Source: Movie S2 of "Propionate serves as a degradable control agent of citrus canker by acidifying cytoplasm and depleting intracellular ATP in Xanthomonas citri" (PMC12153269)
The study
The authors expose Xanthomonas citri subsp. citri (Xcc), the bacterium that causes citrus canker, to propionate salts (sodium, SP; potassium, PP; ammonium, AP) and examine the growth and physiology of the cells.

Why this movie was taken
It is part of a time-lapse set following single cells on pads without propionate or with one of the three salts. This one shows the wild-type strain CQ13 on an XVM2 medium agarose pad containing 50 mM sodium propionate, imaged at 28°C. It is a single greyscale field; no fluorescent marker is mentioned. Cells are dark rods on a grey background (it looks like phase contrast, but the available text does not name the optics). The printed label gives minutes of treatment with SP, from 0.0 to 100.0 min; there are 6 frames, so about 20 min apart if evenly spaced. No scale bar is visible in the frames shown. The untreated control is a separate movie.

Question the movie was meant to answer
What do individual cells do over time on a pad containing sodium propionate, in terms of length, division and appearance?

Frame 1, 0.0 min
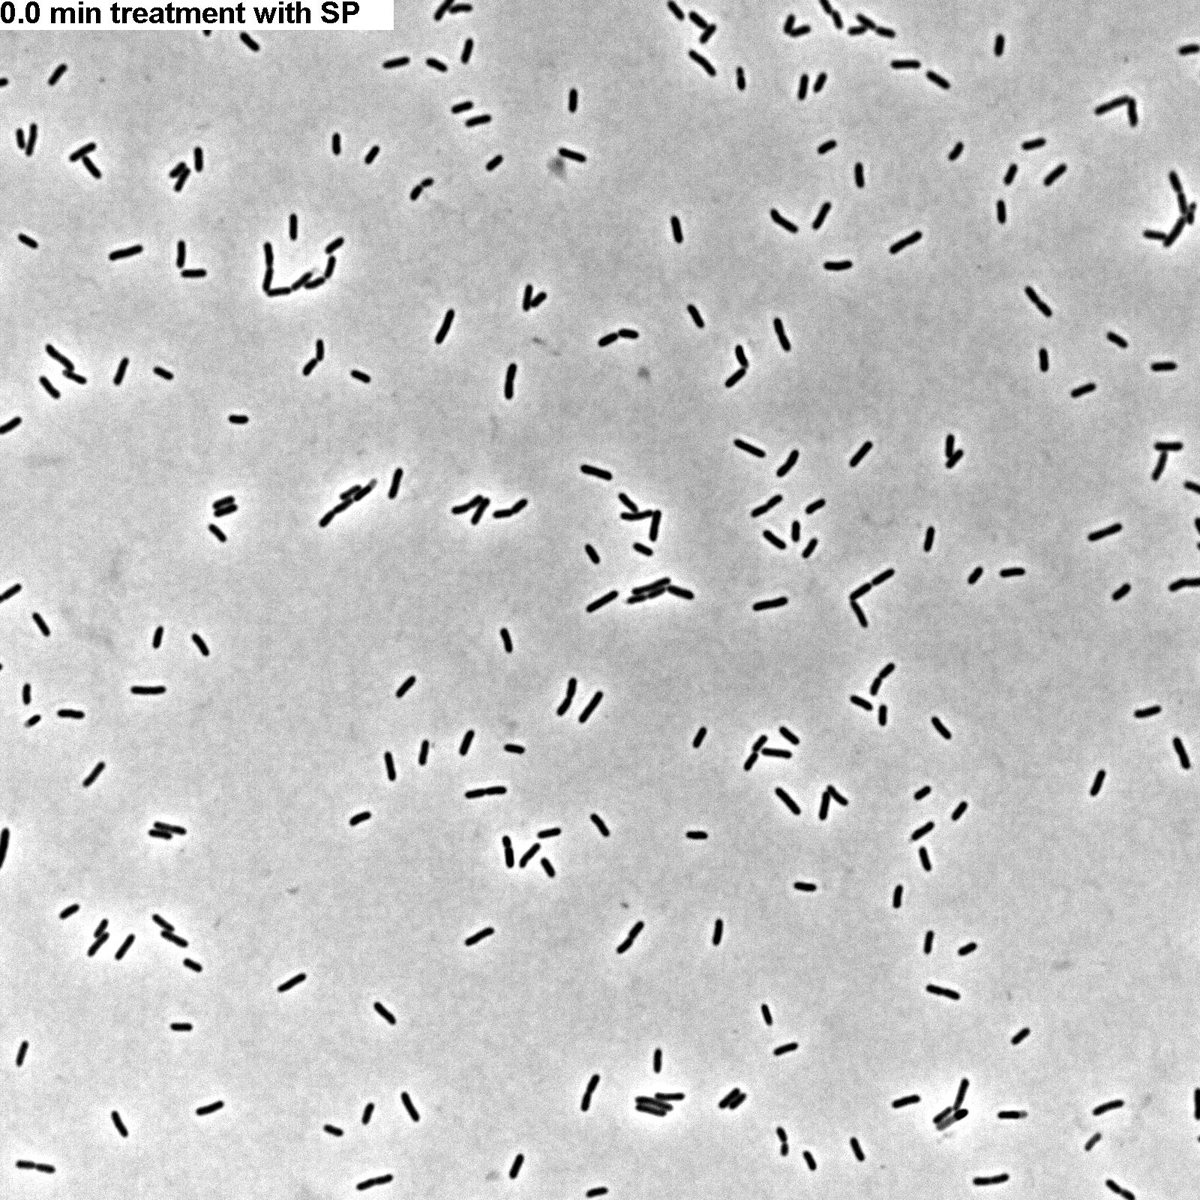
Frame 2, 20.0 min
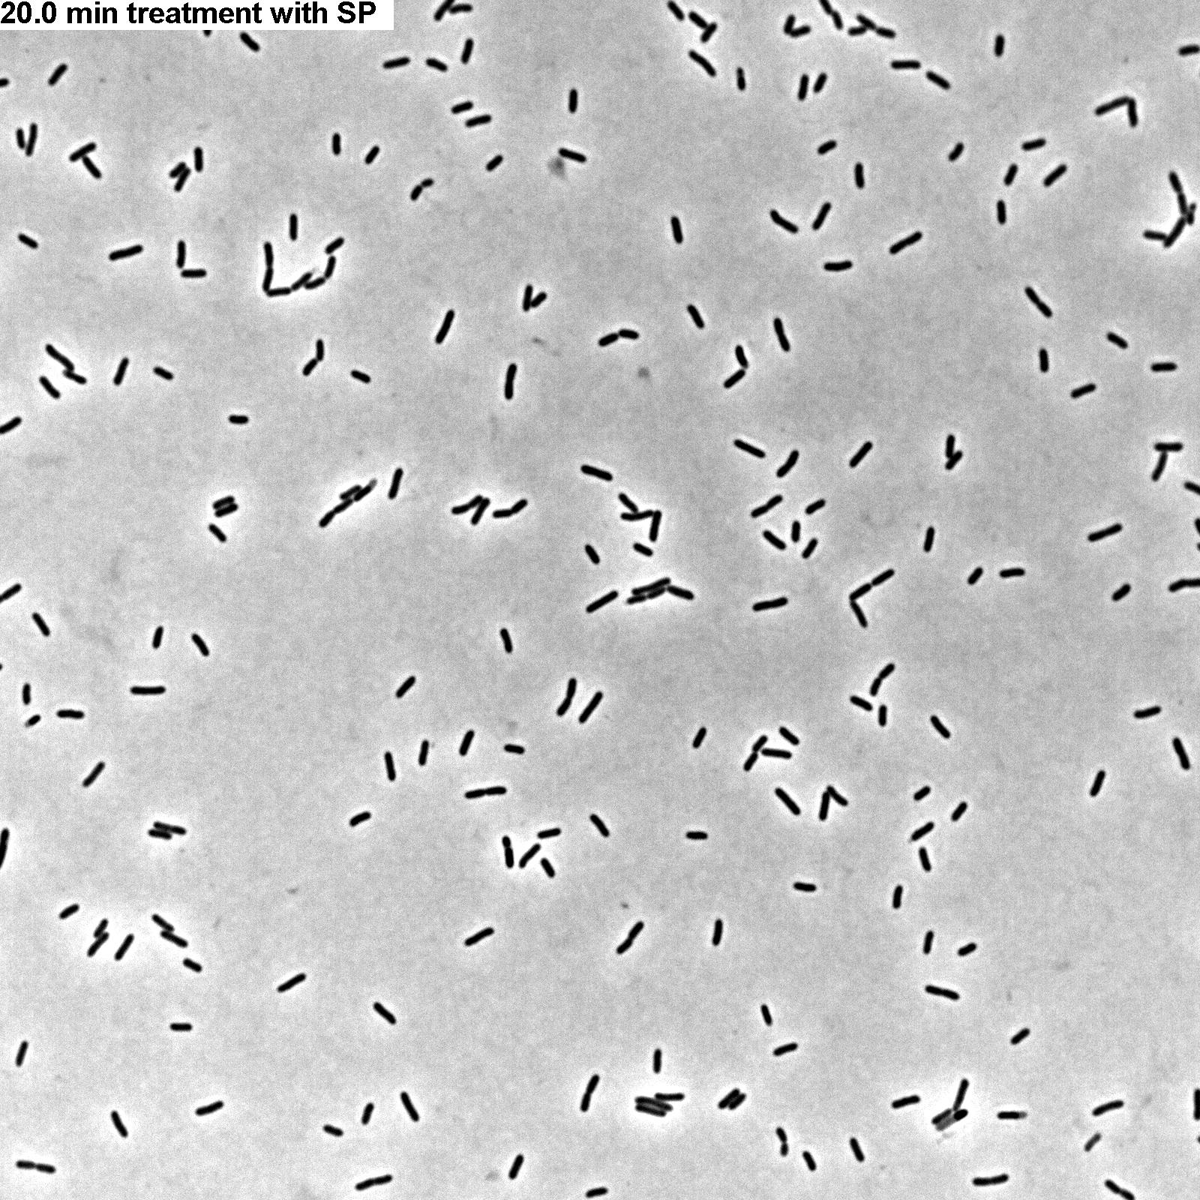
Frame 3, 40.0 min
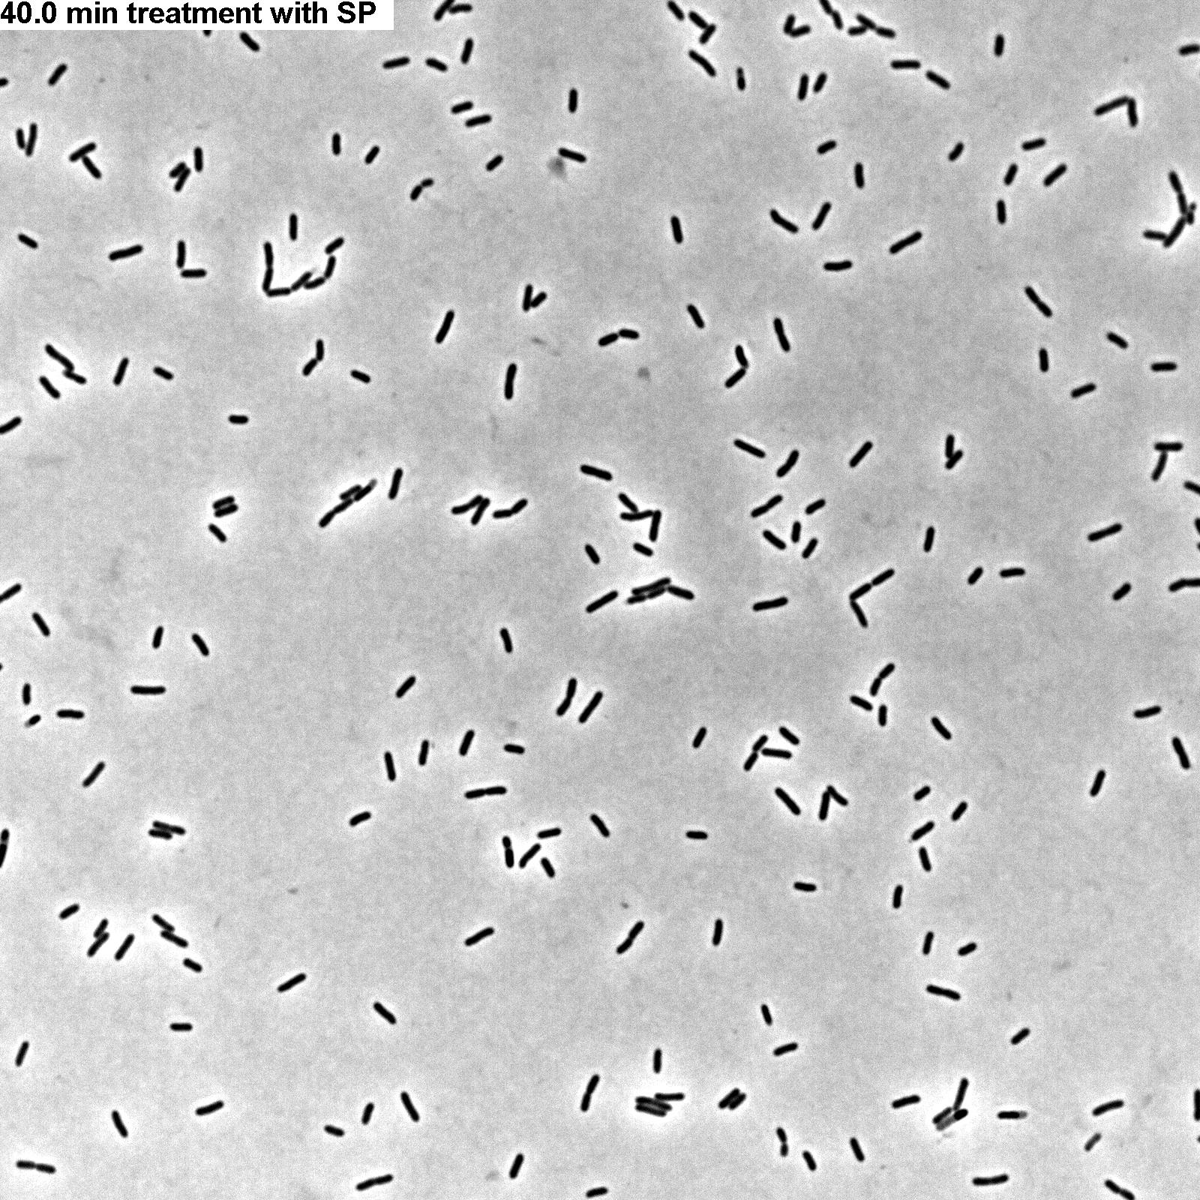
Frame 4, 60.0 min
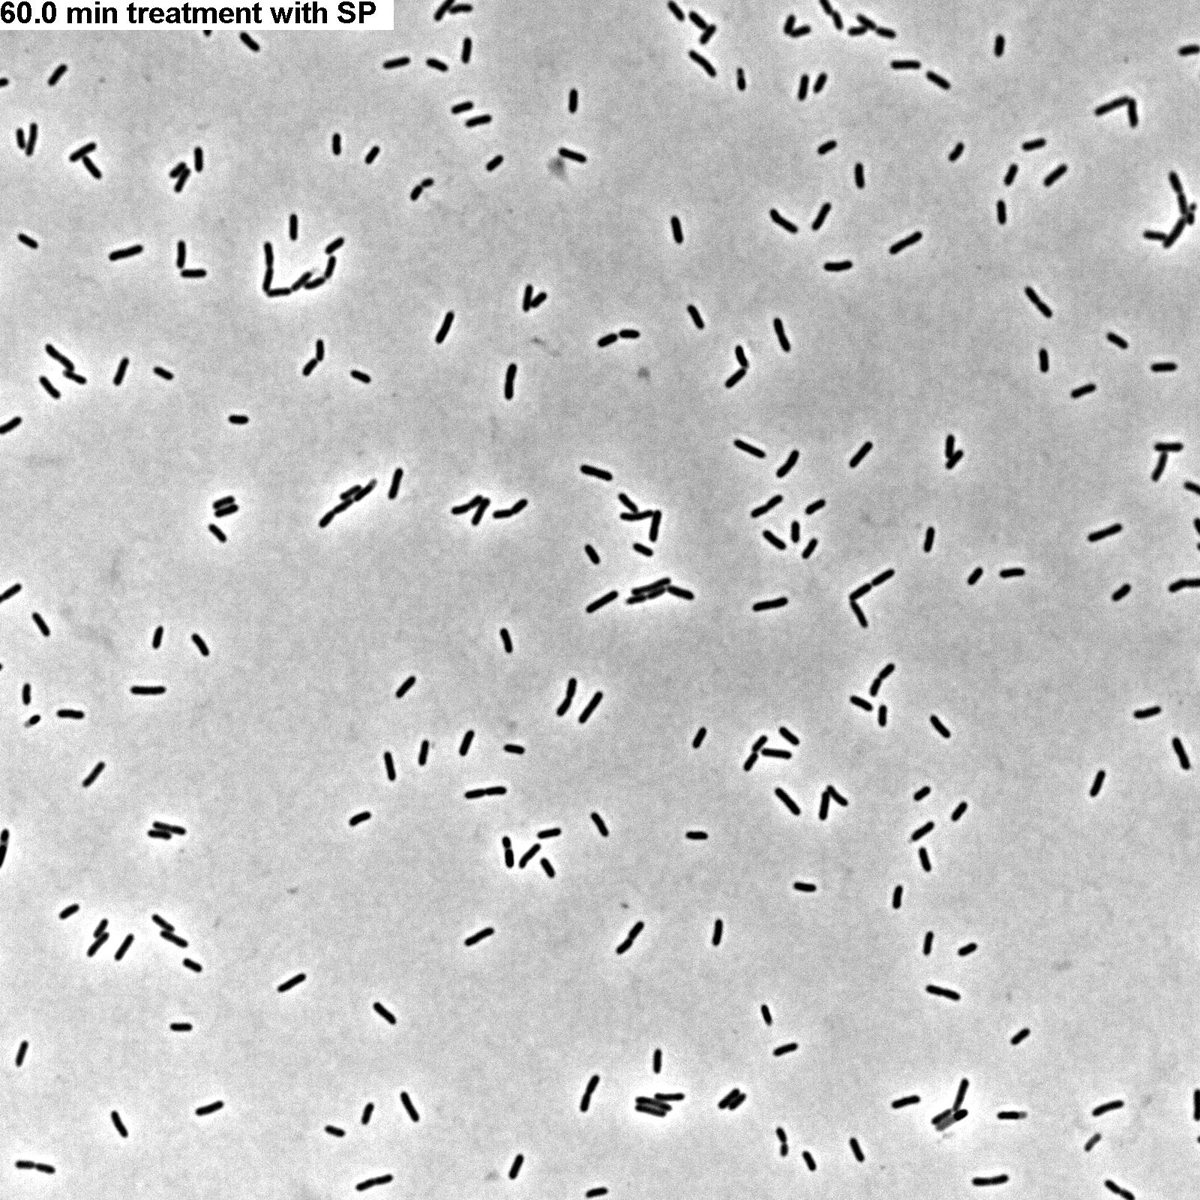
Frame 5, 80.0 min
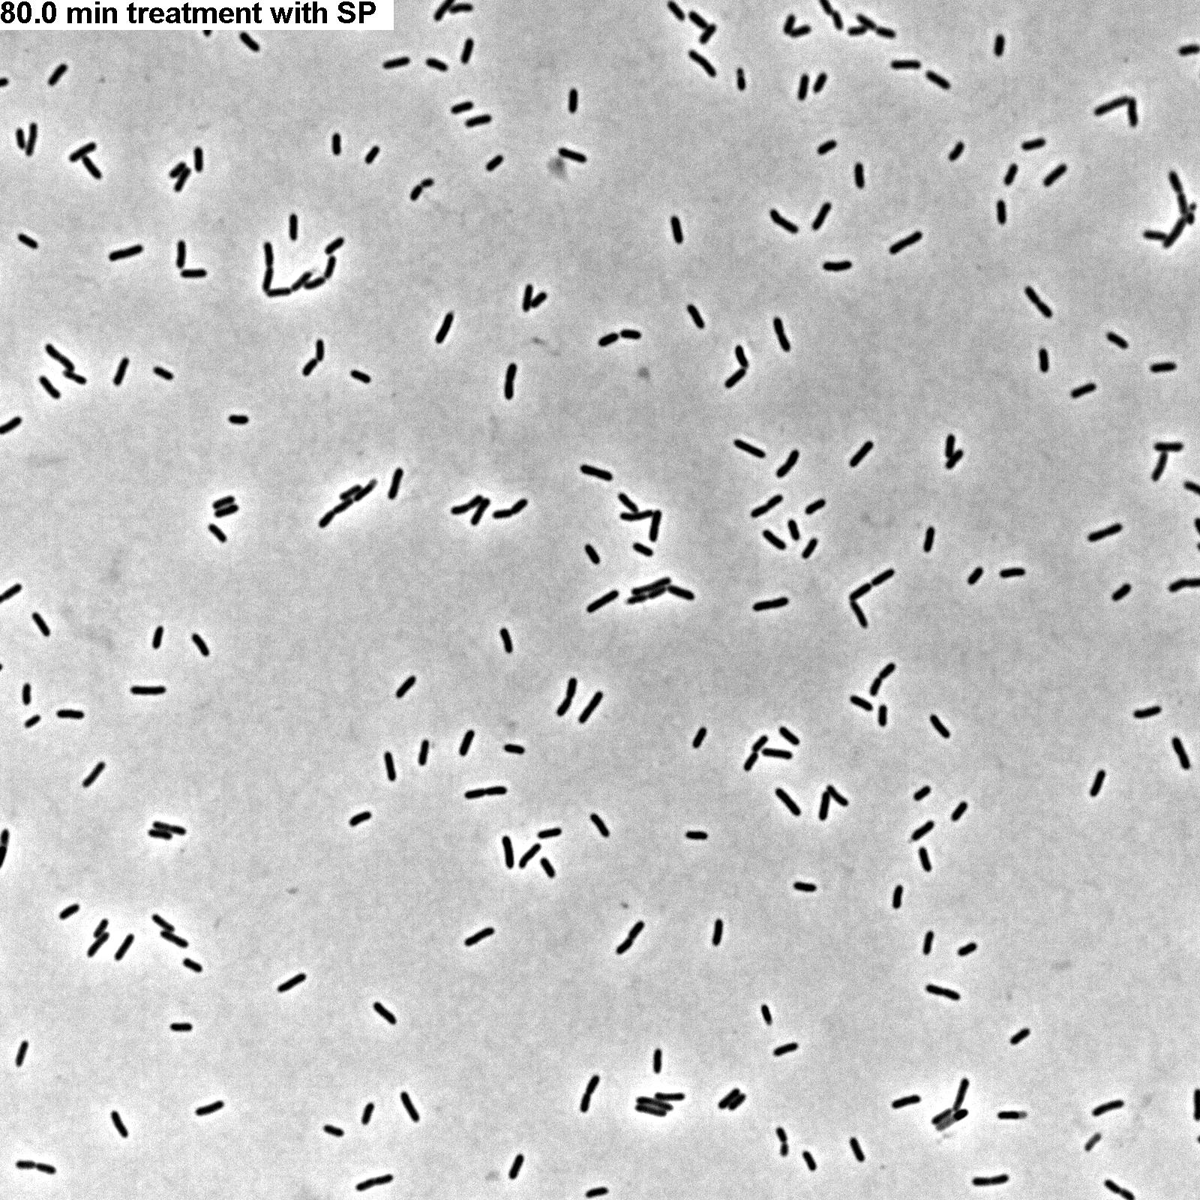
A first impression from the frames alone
Cells already constricting stop with the septum unfinished, and no reductive division occurs. Seen: rods pinched at 0 min are still joined at 100 min with about the same constriction, short and long rods keep their length (median change about 1%, from the notes), and no cell clearly completes division. Known: when only elongation or nutrients are limited, many bacteria still finish divisions already begun and become shorter; when only septation is blocked, they filament. Neither happens here. Inference: the block reaches envelope synthesis or energy supply quickly enough to freeze septa in progress, so a single division-protein or cell-cycle target is unlikely. Sodium or osmotic load could contribute, but the arrest on the other two salts described in the notes makes sodium itself unnecessary.

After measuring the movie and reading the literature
Half-finished cell divisions stay frozen on propionate
On a pad with sodium propionate, 13 of 14 clearly pinched citrus canker bacteria kept the same pinch for 100 minutes, while untreated cells deepened theirs and divided; whether the drug stopped active divisions or the cells never resumed growth after the overnight culture cannot be seen in the movie.

The decisive test, filming exponential cells before and after propionate, is not in these files, so the movie shows that septa are static but not that propionate stopped them.

Bacteria already pinched at midcell usually finish dividing, and many starving ones do too. The first reader noticed that pinched Xanthomonas citri cells on 50 mM sodium propionate do not.

That observation holds. The six frames are independent exposures with almost no drift. Of 150 tracked single objects, 148 stayed whole, 2 were lost or merged and none split. Fourteen were clearly constricted at the start and 13 kept their depth within about 0.04; the median change was +0.004 (95% CI -0.011 to 0.030). In the untreated movie 15 of 25 constricted objects deepened within 20 min and 16 splits were scored. Potassium and ammonium propionate gave the same freeze in 19 and 18 objects.

Some results count against a perfect freeze. Without the single-cell filter 1 of 178 objects was scored as splitting, and I did not inspect it. One off-centre notch deepened and then vanished. Length rose by about 1% on the sodium salt only, near a constant 0.3 px, which could be optical or slight growth.

The interpretation is partly supported. Lack of both elongation and septation argues against a pure division-protein target. The claim of a block fast enough to freeze septa in progress is untested. The cells came from an overnight culture. At 0 min treated objects were shorter (26-27 versus 34 px) and less often constricted (9-13% versus 20%) than controls, in one field each and without a statistical test. The simplest reading is that control cells had begun outgrowth while treated cells had not, their notches being leftovers. Overnight cells may also have made their reductive divisions already. Three counter-ions argue against sodium, but no matched salt or pH control exists, and ammonium-treated cells lose viability (Fig 5C).

The paper reports delayed first division and slowed elongation, and Fig 1G shows the unchanged rods. It proposes acidification, a 50% ATP fall and a dormant-like state, measured in bulk. I found no septum measurement in the parts read. Arrest without reductive division is known: E. coli arrested abruptly with serine hydroxamate does not make these divisions, whereas 38% of carbon-starved E. coli divide after growth stops.

This is a real but expected part of a reported growth arrest. What remains new is a count: static constrictions on propionate in this species.

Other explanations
1. Rapid freezing of septa that were actively closing (first reader), about 20%. For: depth constant from the first interval (0 of 14 SP objects deepened >0.08). Against: no pre-treatment frame; the 0-min size difference. Not separable from the lag explanation here.
2. Salt, counter-ion or pad pH, about 8%. Against: the freeze occurs with three counter-ions. But no matched chloride or pH control exists, and AP is a weak control because those cells lose viability.
3. Dying cells: about 5% for SP. In Fig 5C survival falls only modestly at 100 mM SP and 40 mM PP but steeply at 5 mM AP by 2-3 h, so for the AP movie death may contribute substantially. No viability readout in any movie.
4. Frame repetition or imaging failure, <1% (control grows in the same format).
Separate question: some notches may be sealed septa or touching sisters that merely do not move apart; perhaps 15-25% of notches, an estimate, not a measurement. One of 14 disappeared. Most lie at 0.43-0.50 of cell length (13 of 14), as septa should.
'A single division-protein target is unlikely' is supported by lack of elongation: a pure division block would be expected to filament (established knowledge). Envelope or energy as target is untested.

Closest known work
Nearest, opened: PMC12758538. E. coli in disrupted growth arrest (abrupt serine hydroxamate) 'do not undergo reductive divisions', unlike regulated starvation. Same: arrest without reductive division. Differs: organism, agent, exponential start; I saw no septum-width measurement in the passages read. Left as new: constriction depth measured as static on propionate in X. citri, 51 objects over three salts.
Others opened in passages: PMC13639054, carbon-starved E. coli stop elongating at once yet 38% divide within 10 h; contrast case, exponential start, longer window. PMC5005932, M. smegmatis without carbon stays septated and undivided, trace carbon lets it finish; new septa form there. PMC3793866, indole as ionophore blocks E. coli division, via Min/FtsZ ring. PMC8406135, CCCP gives all-or-none arrest. PMC7587203, chalcones lower ATP in X. citri while GFP-ZapA stays at midcell; static images.
Abstract only: PMC4831469, temperature stress arrests division in Xcc; PMC2377270, no division seen in stationary E. coli.

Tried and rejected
Duplicate frames and drift: rejected. Slow median narrowing: bounded below 0.03 in depth. The 1% length rise as growth: neither shown nor excluded. The 1 of 178 split in the unfiltered set: unresolved, not inspected. Vanishing notch at (851,508): one object, unexplained, not used as evidence of septum reversal. A supplementary figure page was requested after the limit and could not be seen.

